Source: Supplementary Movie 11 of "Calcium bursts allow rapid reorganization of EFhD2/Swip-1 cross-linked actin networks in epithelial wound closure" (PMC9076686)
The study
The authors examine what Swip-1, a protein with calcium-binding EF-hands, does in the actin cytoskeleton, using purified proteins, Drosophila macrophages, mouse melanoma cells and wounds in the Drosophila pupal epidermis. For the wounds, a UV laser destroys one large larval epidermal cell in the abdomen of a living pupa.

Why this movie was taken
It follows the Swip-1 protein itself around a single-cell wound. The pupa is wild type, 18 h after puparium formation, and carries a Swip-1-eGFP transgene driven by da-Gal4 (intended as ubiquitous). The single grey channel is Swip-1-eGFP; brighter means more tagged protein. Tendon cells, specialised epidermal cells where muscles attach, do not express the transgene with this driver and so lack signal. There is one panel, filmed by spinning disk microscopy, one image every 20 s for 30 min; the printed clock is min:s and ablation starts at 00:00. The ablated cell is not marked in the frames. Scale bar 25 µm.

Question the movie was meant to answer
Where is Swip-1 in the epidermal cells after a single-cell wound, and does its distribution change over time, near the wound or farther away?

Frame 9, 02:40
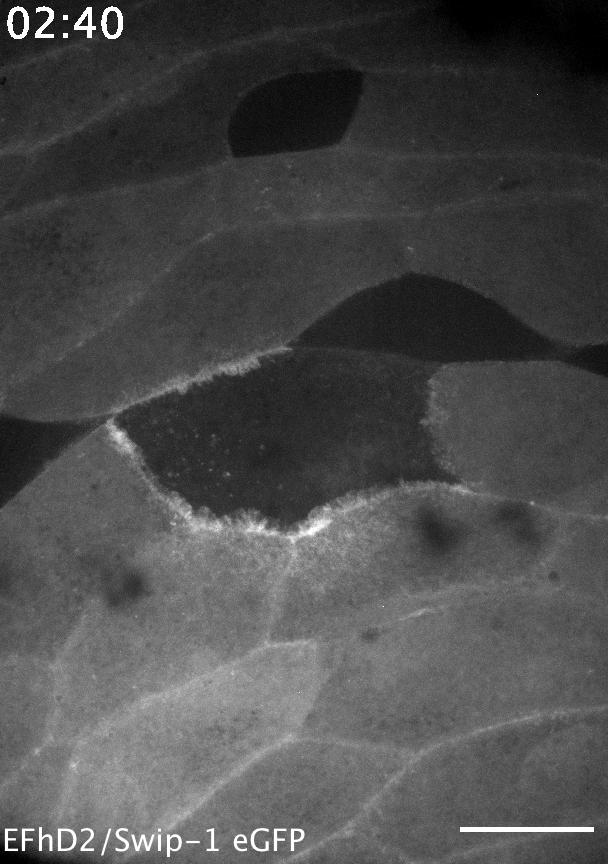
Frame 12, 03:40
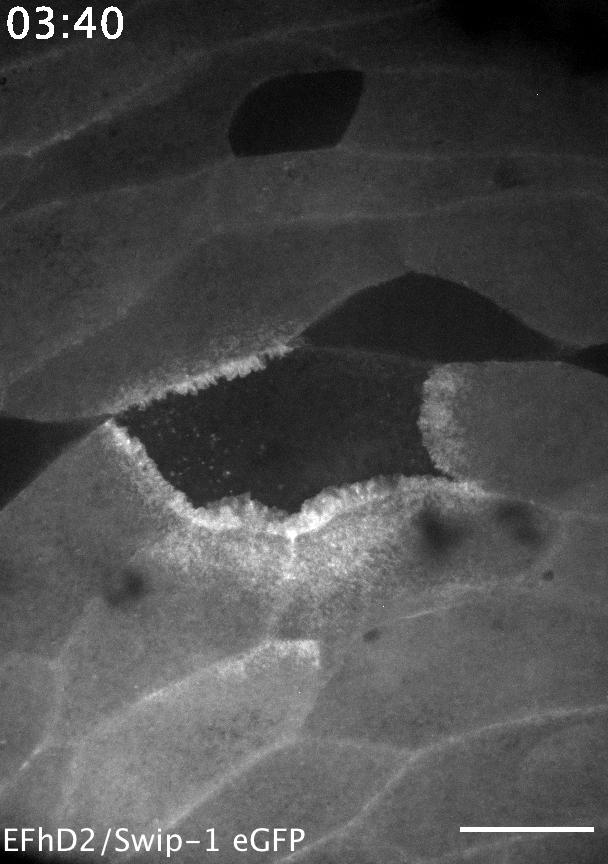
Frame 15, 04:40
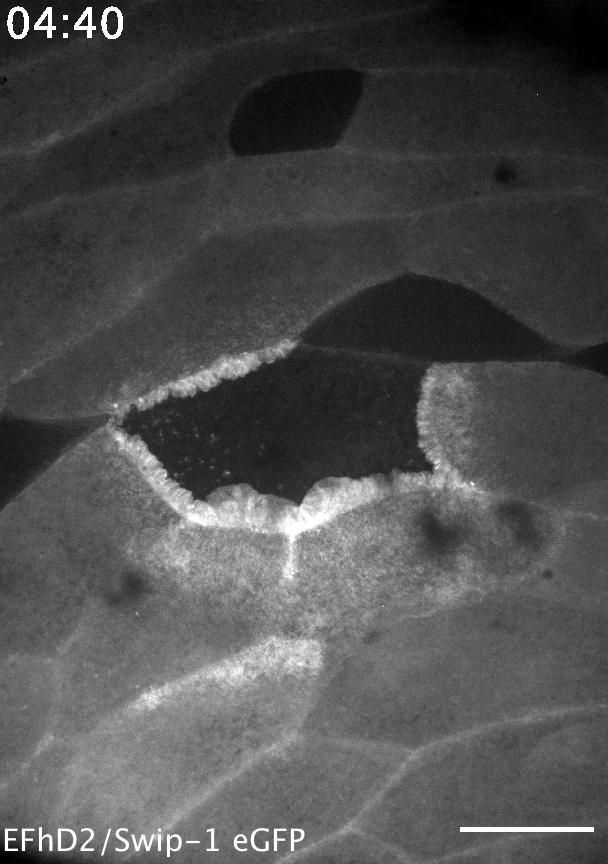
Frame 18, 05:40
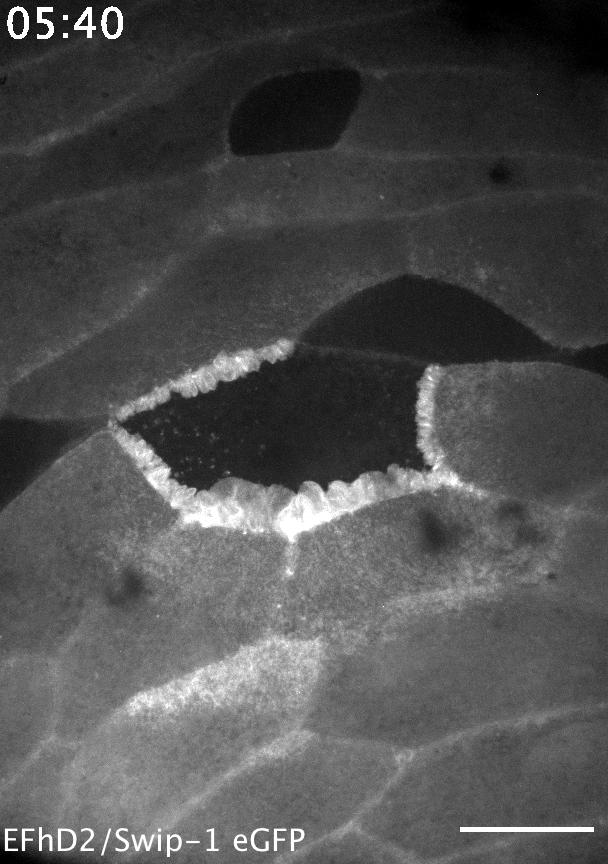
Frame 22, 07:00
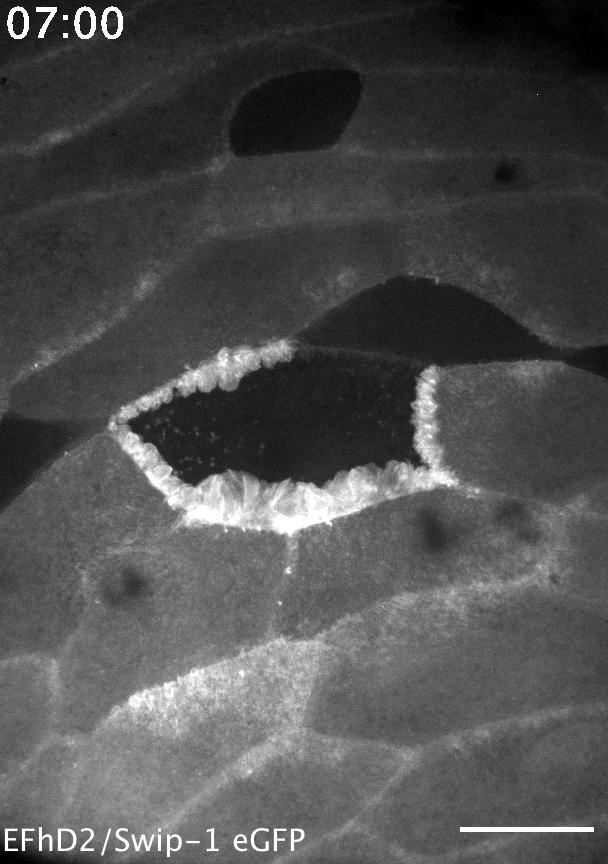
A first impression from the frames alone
Two second-row cells at similar distance from the wound respond more than a minute apart, and the first starts at its corner near the foot of the shared first-row contact. Seen: by 03:20 Swip-1 brightens at the corner of the left second-row cell, close to where the contact between the two first-row neighbours ends. The first-row granular zone has not yet reached that border. The right second-row cell lies at a roughly similar distance from the wound margin (about 20-25 µm by the scale bar) but gains its band only around 05:00-05:40. Inference: a simple distance-dependent signal acting on equally sensitive cells would not give this order. Cells may differ in threshold or coupling, or the signal may travel preferentially along the lateral space of the shared contact. The early cell is also the brightest, so higher transgene level could make its band detectable sooner.

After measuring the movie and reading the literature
Neighbouring cells behind a wound respond out of step
In one fly skin wound, two touching cells one row behind the wound gathered the actin-linking protein Swip-1 on their wound-facing edges about 60-100 seconds apart close to the corner where they meet, but only about 20-60 seconds apart farther along, for a reason the movie cannot reveal.

Limits first: this is one wound and one pair of cells, no second Swip-1 wound exists among the movies, and the mechanism was not tested. In the only comparable movie (Lifeact), the lag between whole cells does not repeat.

After one larval epidermal cell is destroyed, its neighbours gather Swip-1 at the wound edge and a granular zone moves back through them. Cells in the second row then form bands along their own wound-facing edges. I asked whether two such touching cells, at similar distance, start together.

Near the corner where they meet, they do not. The left corner reaches half-rise at 218 s and the right corner, about 7.6 µm away, at 311 s; their margin distances are 22.6 and 23.4 µm. Shifting the measuring spots gives a median lag of 80 s, with the right cell later in every draw for the two pairs nearest the corner. Along the whole edges the right cell's median is later in 6 of 6 pairs, but by at least 60 s in only 3, one of them noisy; the other three differ by 20-60 s. Whole-band correlation gives 60-80 s for rates of change and 40-60 s for levels. So the reader's 'more than a minute' is true near the corner and too strong elsewhere.

Two details also weaken. The left cell starts at its corner by only one frame, the limit of the recording. The first-row zone had not reached the border on the left, where the cell in front barely responds, but on the right it arrived at almost the same time.

Own-baseline normalisation makes a pure brightness effect unlikely, though a real dose effect remains open. A smooth wave with a fitted origin leaves the left cell early and the right late by about 30 s each, but it also fits first-row cell A badly. The first calcium wave in another pupa crosses the tissue just outside the first responders within 6-9 s. The shared contact had not visibly brightened to its foot when the left cell began, which argues against the proposed path without excluding an invisible signal. In Lifeact Movie 10 adjacent corners differ (150 versus 240 s), yet the two cells' earliest times are one frame apart.

The favoured reading, by inference, is start times set partly cell by cell; ordinary scatter is the main rival. The paper shows this wound and reports a delayed response; its other wound figures and the supplement passages read add no timing. Stepwise activation by wound calcium is known; two likely prior papers could not be read.

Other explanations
1. Ordinary scatter of a noisy, patchy wave, seen once: about 20%. Cannot be excluded with one pair.
2. Brightness: about 10%. As detection, weakened: own-baseline half-rise keeps the corner lag, though R's smaller rise makes its times less certain. As biology (Swip-1 dose), untested: L is also the brighter cell (F0 143 versus 107).
3. Shared first-row contact as a preferred path: about 10%. For: L's corner touches the foot and is first by one frame. Against: at frame 11 the contact itself is 20-40% brighter only over its first 7 µm, 8% at 12 µm and 5% or less near the foot; R's corner is only about 10 µm past the foot yet about 80-90 s late; one Movie 10 cell is as early mid-edge as anywhere. Limit: Swip-1 brightness does not report an extracellular signal, so the path is not directly tested.
4. Smooth distance law with displaced origin: about 5%. Fitting the origin does not remove the step.
5. Arrival of the first calcium wave: about 2%. In Movie 12 (other pupa, other reporter) tissue within about 50 px beyond the first responders half-rises at 6-9 s in all directions. Any calcium phase after 72 s is untested.
6. Drift, focus or overlap: about 3% for the whole effect, though overlap could shift R by a frame or two.

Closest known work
Nearest opened: PMC9076686 (the source): same wound, reports the delayed distal response; what is left as new is the unequal timing of two adjacent second-row cells and its step at their corner.
PMC3629559, Razzell 2013 (opened by keyword): embryo wound calcium crosses cells consecutively via gap junctions at 6.9 µm/s. Same: stepwise cell activation. Different: calcium, embryo, seconds.
PMC8476025 (opened by keyword): pupal laser wounds, membrane tears, gap junctions, later cytokine/GPCR signalling; no Swip-1 timing.
PMC10070769 and PMC11519390 (opened by keyword): same group; no second-row asynchrony in the passages found.
Not available and so unchecked: PMC3718973 (Antunes 2013, actomyosin waves after wounding), PMC8367014 (O'Connor 2021). Either could hold prior art.

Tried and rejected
Went against the claim: lag shrinks to 20-60 s away from the corner; threshold readings overstate it; R's third and sixth spots unreliable; no cell-level lag of over a minute in Movie 10; crude model fit in A; wide third-row scatter.
Tests done: shift robustness and contact kymograph, free-origin model, calcium ring. Mutant Movie 13 not scored. The first edge-distance calculation returned inf and stopped in R's deeper bins; redone in a check. Four failed attempts to open three papers.
Not possible here: many wounds, calcium plus Swip-1 together, blocking gap junctions or extracellular signals.

